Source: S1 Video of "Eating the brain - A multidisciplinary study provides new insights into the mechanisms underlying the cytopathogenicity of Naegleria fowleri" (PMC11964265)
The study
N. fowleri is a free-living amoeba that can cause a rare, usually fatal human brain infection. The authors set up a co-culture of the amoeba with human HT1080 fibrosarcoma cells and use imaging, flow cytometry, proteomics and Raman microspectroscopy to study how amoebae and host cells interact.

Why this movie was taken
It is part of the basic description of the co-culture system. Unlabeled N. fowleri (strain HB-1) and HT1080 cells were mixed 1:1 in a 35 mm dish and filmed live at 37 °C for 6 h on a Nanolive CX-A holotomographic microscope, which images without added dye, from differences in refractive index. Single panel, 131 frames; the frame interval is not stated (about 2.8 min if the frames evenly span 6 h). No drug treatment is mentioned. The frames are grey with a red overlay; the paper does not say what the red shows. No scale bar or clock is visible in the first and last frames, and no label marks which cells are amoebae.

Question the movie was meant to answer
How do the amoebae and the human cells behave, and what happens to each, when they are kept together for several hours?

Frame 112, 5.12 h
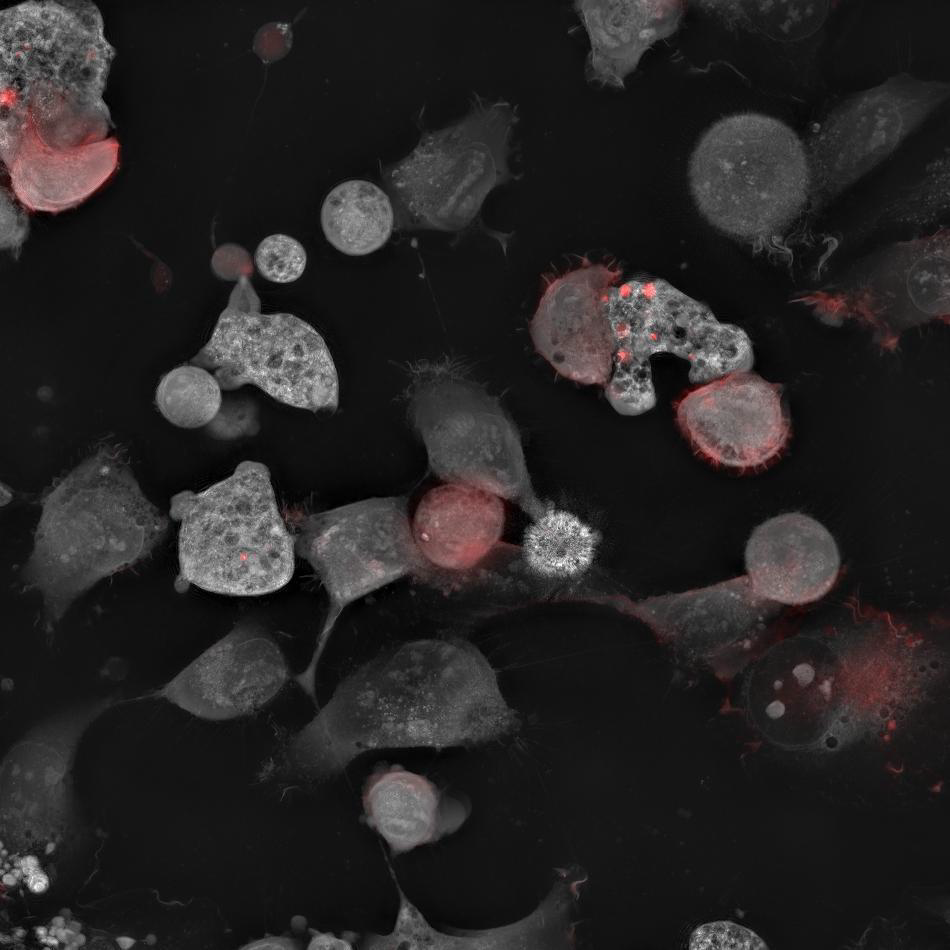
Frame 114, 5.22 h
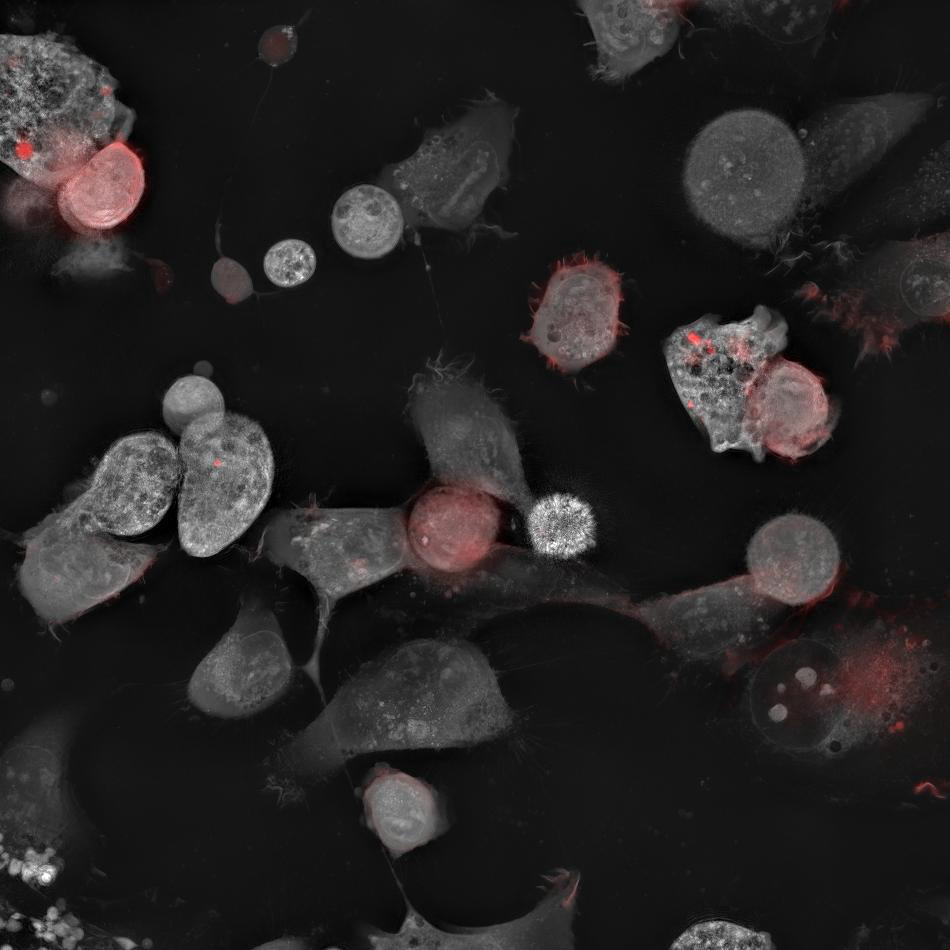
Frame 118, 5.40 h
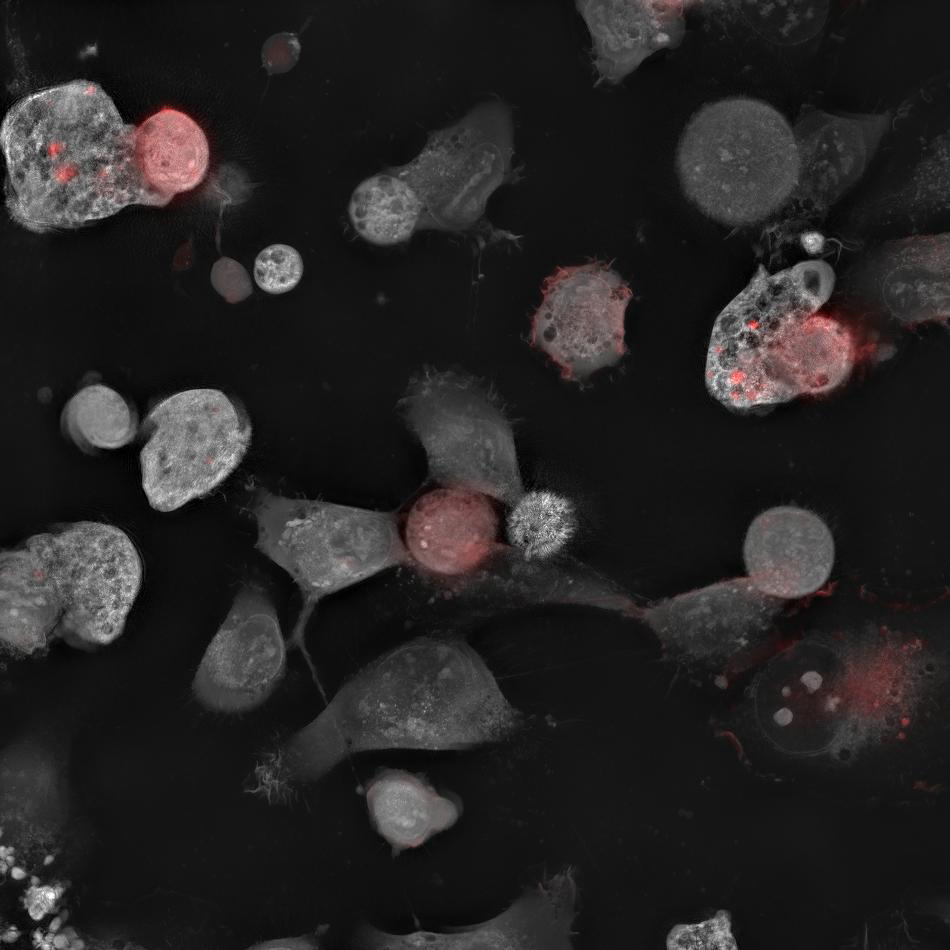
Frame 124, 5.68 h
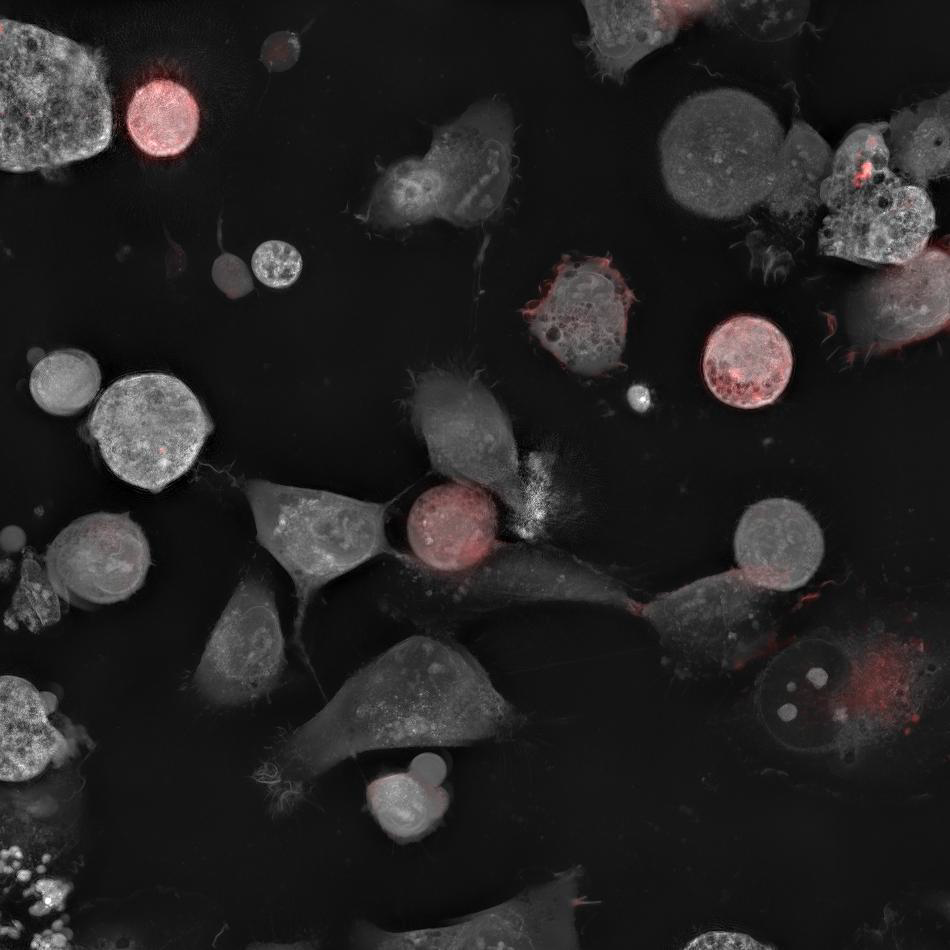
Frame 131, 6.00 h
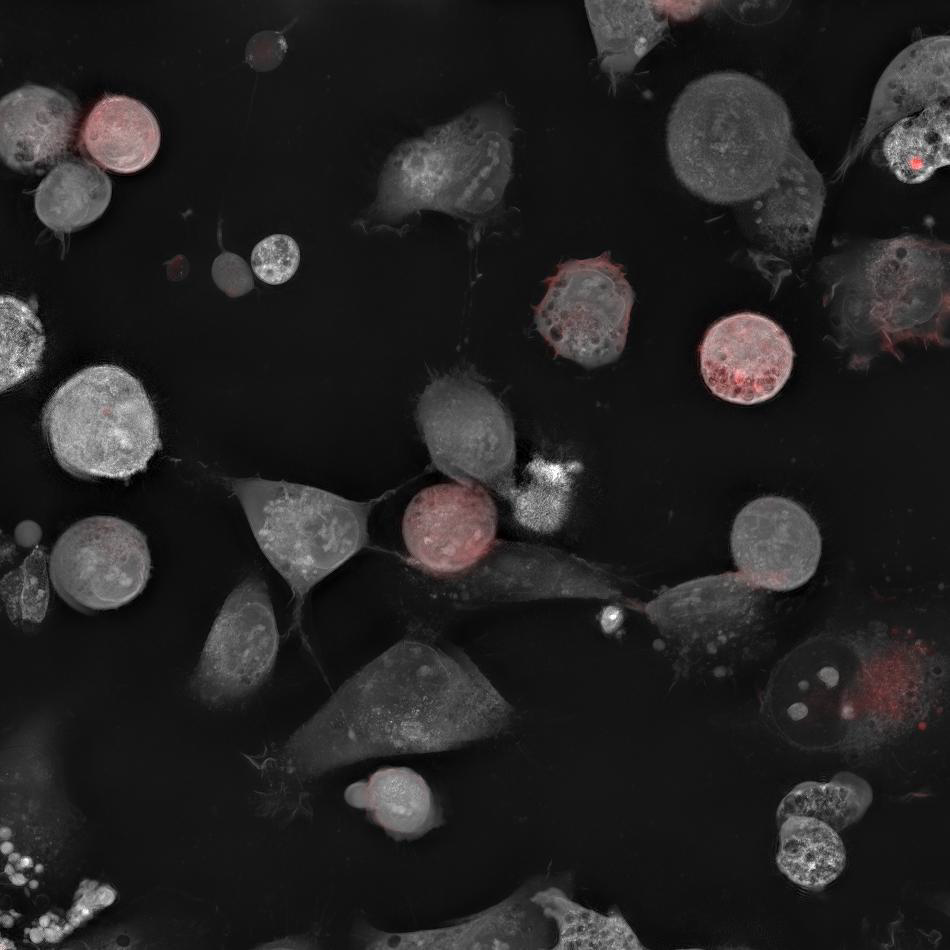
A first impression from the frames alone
The 'recovered' sphere may have gone onto, into or been joined with its neighbour. Up to 5.22 h a round vacuolated host and a separate flat host lie side by side. At 5.31-5.45 h the sphere overlaps the flat cell more, and from 5.63 h to the end I can make out only one spread outline with a dense granular centre where the sphere was. My notes called this respreading. The same images allow the sphere to spread on top of its neighbour, to be taken up by it (a cell-in-cell event such as entosis, known in other tumour cells when cells lose matrix attachment) or, less likely, to fuse with it. A living neighbour internalising an injured, detached cell would be an unexpected fate in an amoeba co-culture, and it would remove one of the clearest recovery cases.

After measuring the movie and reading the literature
Rounded cell flattens again beside its neighbour
In one case, a human tumour cell that had been overrun and rounded up by an amoeba most likely settled back down and spread again, partly overlapping its neighbour, and showed no sign of being swallowed by it.

What cannot be tested comes first: there are no z-slices, no membrane label and no nucleus count, so the arrangement of the two cells is inferred from one view. The event is a single case.

The history is visible. A flat cell (frames 78-81) is covered by an amoeba (82-87) and stands as a sphere from about frame 88 to 118, roughly 1.4 h. It fills with clear vacuoles. It and the flat neighbour then come together; the distance from its centre to the neighbour's nucleus halves, from about 110 to 53 px. The first reader's overlap and loss of the round outline are real.

What the stills hid is where the new outline comes from. Fine projections appear at frames 118-120 on the side facing away from the neighbour and a ruffled sheet follows. Its edge moves from 38-42 to 60-66 px from the body's centre, while the flanks stay at 36-42 px and near background. A neighbour wrapping the sphere should fill those flanks. The same test gives 12 of 12 bright sectors for an amoeba ringed by a host at frame 64, though only part of them two to six frames earlier, so it can miss partial enclosure. The sphere's edge also softens from about 21 to 9 grey levels while two control bodies stay sharp. The vacuole and crescent nucleus of entosis are not seen.

Several results do not fit simple spreading. The combined outline shrinks from 17,303 to 12,656 px, perhaps because the neighbour retracts. Contact with the neighbour widens on both sides. Some shrinkage of the bright body precedes the sheet. No second nucleus is resolved. And 0 of 9 other rounded hosts respread; several of these rounded late and were followed for under an hour.

I favour re-adhesion and respreading with partial overlap, about 80%. A neighbour creeping underneath is the main rival (13%); uptake (3%) and fusion (2%) are unlikely but not excluded. That the amoeba caused the rounding, and that the cell is healthy, are also inferences.

The paper uses the movie to illustrate cytopathogenicity. The text passages, Fig 1, Fig 5, S1 Fig, S10 Fig and reviewer response that I read do not address this event. The nearest opened paper describes recovery after chemical stress. What is left is one example of a known kind of behaviour, in 1 of 10 rounded hosts. The cell-in-cell idea does not remove this recovery case; it leaves it likely but unproven.

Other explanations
1. Neighbour's sheet creeps under the sphere, or sphere slides over it: about 13%.
- For: the sheet is as dim as the neighbour; the body moves onto the neighbour; the combined footprint does not grow; contact widens on both sides.
- Against: the sheet appears first at the far pole with no link along either flank; the sphere loses its edge. A bridge hidden under the body cannot be excluded.

2. Uptake by the neighbour (entosis-like): about 3%.
- For: overlap grows; contents stay roundish to about frame 124.
- Against: sectors between sheet and neighbour stay bare at frame 131 (-2, 3 and -1, 3). The test can detect enclosure: an amoeba ringed by a flat host is at 26 or more in 12 of 12 sectors at frame 64. At frames 58 and 60 of that same case it is positive in only part of the sectors, so partial enclosure could be missed. No vacuole round the body and no crescent nucleus seen.

3. Fusion: about 2%.
- For: no membrane seen between the cells, no second nucleus resolved.
- Against: vacuolar cluster stays apart from the neighbour's granules to 131. Not excluded.

4. Focus or frame artefact: about 2%. Two controls stay sharp; frames 101-131 are not repeated.

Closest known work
- PMC5655817 (opened at passages), nearest: anastasis; after a chemical stress is removed, most cells regain a relatively normal shape, and late-stage cells rearrange the cytoskeleton. Same: an injured rounded cell recovers shape. Differs: chemical stress with caspase activation; neither was measured here.
- PMC5505699 (opened at passages): live entosis in adherent epithelial cells, inner cell entering during or after mitosis and often dying. Differs: our body flattens and enclosure is not seen.
- PMC10907354 (opened at passages): entosis review; inner cell in a large vacuole, crescent outer nucleus, cadherin junctions, some inner cells escape. Those structures are not seen here.
- PMC8616307 (opened at passages): trogocytosis review including Naegleria; the passages returned describe host damage, not host respreading.
- PMC9166643 (abstract only): anastasis review.
Left as new: one image sequence of a host respreading after N. fowleri contact. Searches in checks (titles and abstracts) returned no such report.

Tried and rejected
- A check: tracker started at the wrong place; only areas follow the sphere, and not at frames 86, 87 and 90. A check: sphere position wrong and it locked onto a small neighbouring body from frame 118; drift values unusable because the reference patch contains moving cells; only nucleus positions used.
- A check footprint was cut by the window top; replaced by a check.
- Integrated brightness (842 to 587, frames 108-131) is not used as mass: projection unknown and both cells change. It does run against a simple redistribution of material.
- A check: one control was lost and one merged with its surroundings. The small round body is not fully isolated; it touches a dim body on one side.
- A check: the intended positive control picked the wrong object; repeated with fixed centres in a check.
- A check: crops cut several of the control cells; replaced by a check.
- High-pass images did not resolve a membrane or a second nucleus.

